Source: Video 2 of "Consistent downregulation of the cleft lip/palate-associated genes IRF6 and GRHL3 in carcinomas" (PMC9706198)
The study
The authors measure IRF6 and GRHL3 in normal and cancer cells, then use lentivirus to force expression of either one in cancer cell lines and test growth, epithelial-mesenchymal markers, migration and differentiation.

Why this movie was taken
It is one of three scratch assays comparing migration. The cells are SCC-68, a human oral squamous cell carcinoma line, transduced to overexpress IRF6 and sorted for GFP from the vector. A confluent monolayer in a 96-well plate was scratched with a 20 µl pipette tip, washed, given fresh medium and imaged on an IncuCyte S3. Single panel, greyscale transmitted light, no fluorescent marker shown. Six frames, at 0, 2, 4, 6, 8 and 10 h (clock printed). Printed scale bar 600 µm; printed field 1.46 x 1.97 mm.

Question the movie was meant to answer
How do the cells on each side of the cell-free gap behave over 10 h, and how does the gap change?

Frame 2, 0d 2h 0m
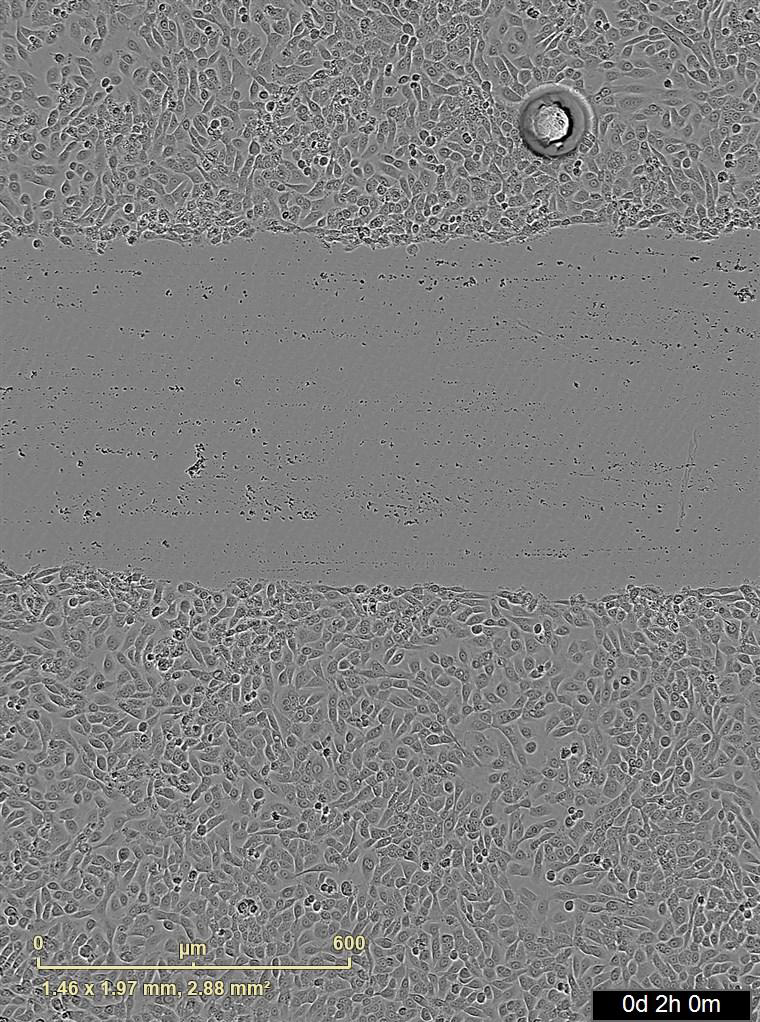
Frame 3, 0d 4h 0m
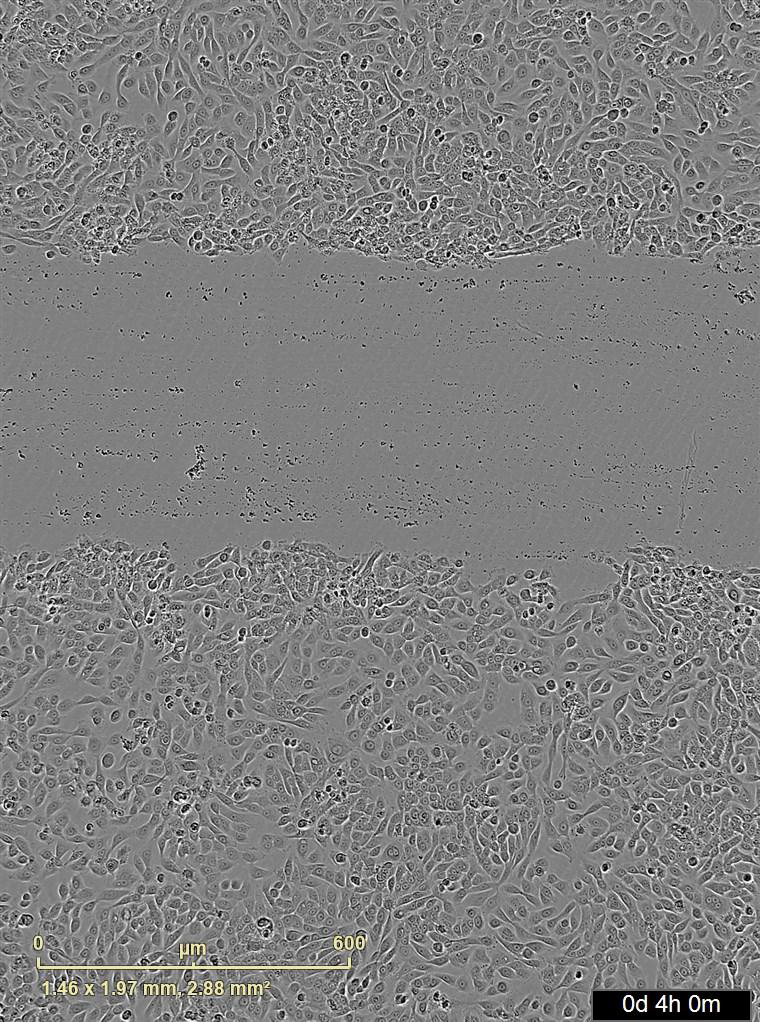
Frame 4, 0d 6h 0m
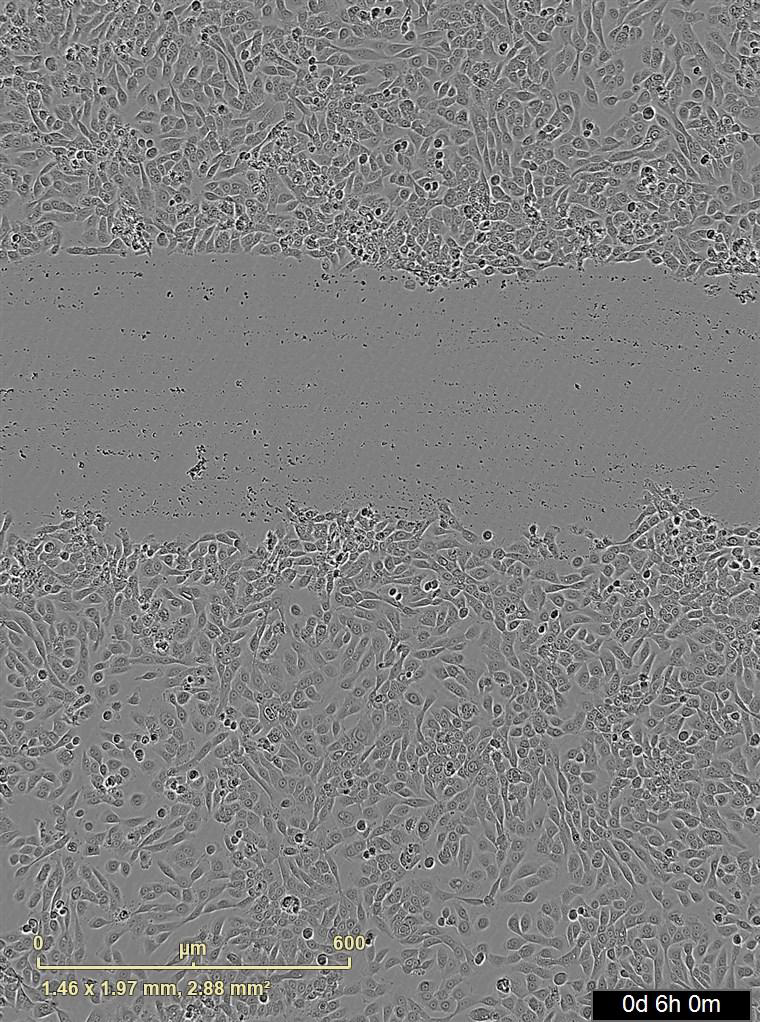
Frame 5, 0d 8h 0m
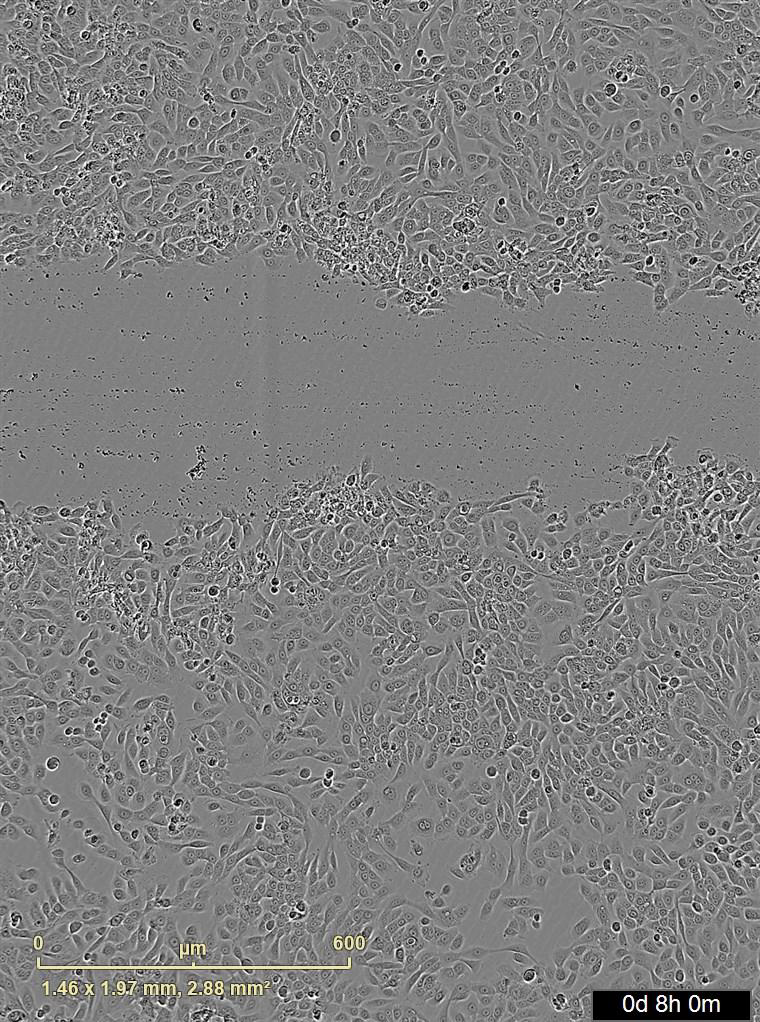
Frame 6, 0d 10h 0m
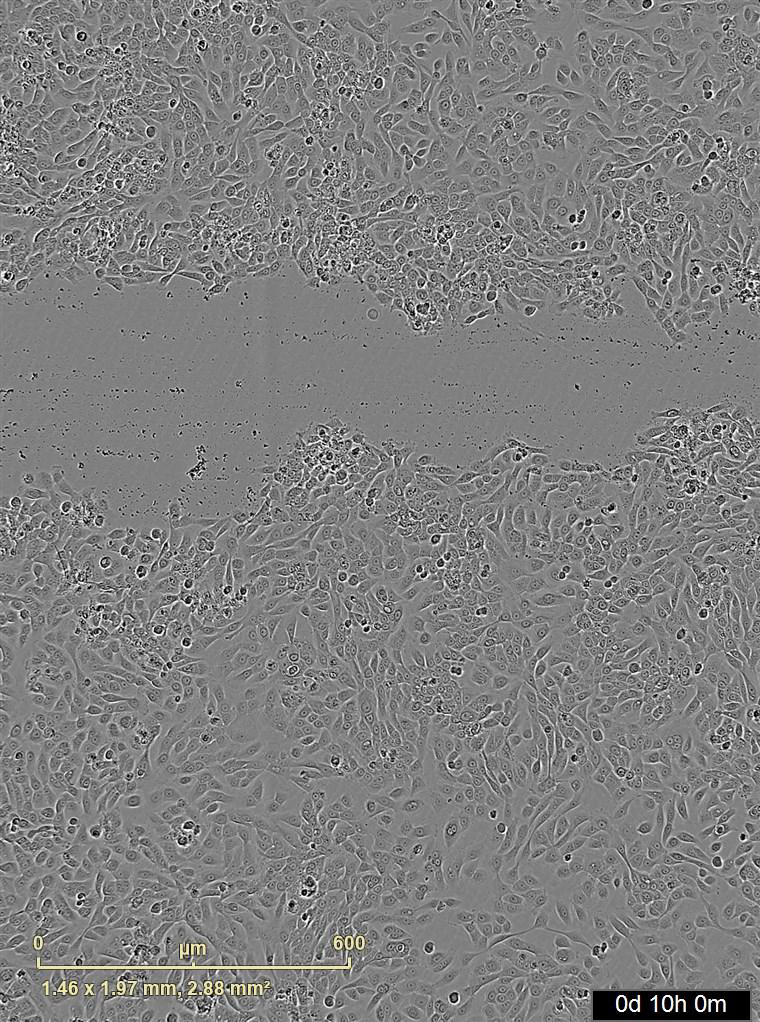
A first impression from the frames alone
Inverted density profile: the advancing edge stays crowded while the sheet behind it thins. In sheets where front cells pull followers, cells are usually largest and most spread at the front and denser behind. Here the frames show small, tightly packed, often granular cells along the edge from 2 h on, with larger, flatter cells and pale spaces behind them, clearest at the upper edge at 6-10 h. The front therefore advances without an obvious row of large spread leader cells. Possible explanations, all inferred, are that the pipette tip piled cells into a ridge, that tension along the edge keeps border cells compact, that deep cells move faster than the front and pile up behind it, or that the edge holds stressed cells that cannot spread. If IRF6 favours compact cohesive edge cells, this could contribute to slow closure. The earlier notes mention pale spaces but do not treat the gradient as reversed.

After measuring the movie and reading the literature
Crowded wound edge, with or without IRF6
In all three scratched wells filmed, the cells next to the gap became modestly more crowded and much more granular than the thinning sheet behind them, and this happened in the control well as well as in the wells given extra IRF6 or GRHL3.

What cannot be settled comes first. There is one well per condition, no nuclear dye, no unwounded field and no insert wound. Flow between frames 2 h apart could not be measured. The cause of the pattern is therefore inferred.

The first reader saw a crowded band along both scratch edges in the SCC-68/IRF6 sheet, a thinner sheet behind it, and suggested IRF6 might hold border cells together. The contrast is real, but the crowding is weaker than it looks and its presence does not require added IRF6.

From 2 h on, coarse refractile texture covers two to three times more area within 150 um of the IRF6 edge than 300-420 um behind it, and pale spaces open deeper in, reaching 12% by 10 h against 2% near the edge. Texture is not density, so I counted nuclei. Shuffled tiles with hidden origin gave 17.2 near and 13.5 deep, 12 tiles each, ratio 1.27, p=0.02, with overlapping ranges. An automatic finder gave 1.04 to 1.19 from 2 to 10 h; its interval cleared 1 in only 3 of 5 IRF6 frames. Against the strict wording, the outermost 50 um is often no denser than the deep sheet, and broad flat front cells exist.

Timing matters. At 0 h none of 3 wells has a denser edge (0.87, 0.95, 0.97), and the border is smoother than the interior. This argues against a ridge already heaped up by the tip, though delayed recoil of injured cells remains possible. Between 0 and 2 h the interior loses density while the outermost zone changes little, so the gradient arises at least partly from thinning behind.

The companion movies answer the IRF6 question. The band is in 3 of 3 wells. The control has the same hand-counted ratio, 1.27, the strongest texture band and the fastest closure; GRHL3 shows it by the automatic count in 5 of 5 frames. Differences in degree between lines cannot be judged from single wells. The paper says migration pattern did not differ among lines, plots only percent closure, and does not describe the gradient in what I read.

My preferred reading is a response of these cells to scratching, wash and fresh medium: a compact border, a spreading interior, and stressed cells and debris adding to the look.

The nearest measurement in print, in lymphatic endothelium, has the opposite sign, sparse at the edge. A preprint on epicardial sheets reports late front contraction but larger front cells. What is left as new is a modest reversed profile in three wells. A nuclear dye, 10-minute frames, an unwounded field and a removable insert would decide it.

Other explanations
1) Pipette tip piled a ridge. Against: at 0 h the border is smoother and no denser in 3 of 3 wells. Delayed recoil of injured border cells is not excluded. About 0.12.
2) Damaged cells and swept-up debris make the band look crowded. For: the coarse-texture excess (1.7-5.9x) far exceeds the nuclear excess (1.04-1.27x); control has debris flaps on its top edge; the outermost 50 um often has no nuclear excess. Against: masked counts still show more nuclei at 17-115 um or so, and granular clumps also lie deep. Surely contributes; about 0.18 as sole cause.
3) IRF6 makes compact edge cells that slow closure. Against: the control has an equal or stronger band and closes fastest (gap 115 um at 10 h, vs 309 IRF6 and 400 GRHL3). A change in degree cannot be tested with one well each. About 0.03.
4) More division at the edge. Against: division-like figures are seen in both zones and the band appears within 2 h; division was not counted. About 0.04.
5) Focus or filter artefact. Against: nuclei are sharp in both zones and the measure has no edge excess at 0 h. About 0.03.

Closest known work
NEAREST: PMC7516198 (DeepScratch; passages opened). Lymphatic endothelial scratch wounds, local cell density against distance from the wound. Same measurement, and no gradient at 0 h; opposite sign at 24 h, lower density at the leading edge. Left as new: the opposite, modest gradient in 3 SCC-68 wells within 10 h.
PMC3167843 (passages opened): an epithelial sheet under tension retracts over many cell diameters when denuded. Related idea of tension release; there the border retracts, here the edge advances; no front-dense band in the passages read.
PMC13404738 (preprint; passages opened): MEC1 gap closure with compression and late contraction of front patches. Similar: front can be compressed rather than pulling. Differs: front cells stayed larger than rear cells; stencil gap, about 24 h.
Not opened, abstract openings only: PMC8492311 (GRHL3 at keratinocyte wound fronts), PMC5990758 (front density and velocity waves).

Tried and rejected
Texture thresholds for the gap edge were fooled by debris; replaced by change against frame 1. The control top edge at frame 1 still failed and was set by hand at y=338. A nucleolus template detector missed many nuclei; replaced by a trained classifier checked on held-out boxes. One pooled run returned nothing and was split up. Ensemble PIV found no coherent flow at 2 h spacing though it recovered a synthetic shift, so cell flow is undetermined, not absent. Six literature searches showed no front-dense band in scratch wounds; they match titles and abstracts only, so this absence is weak evidence.

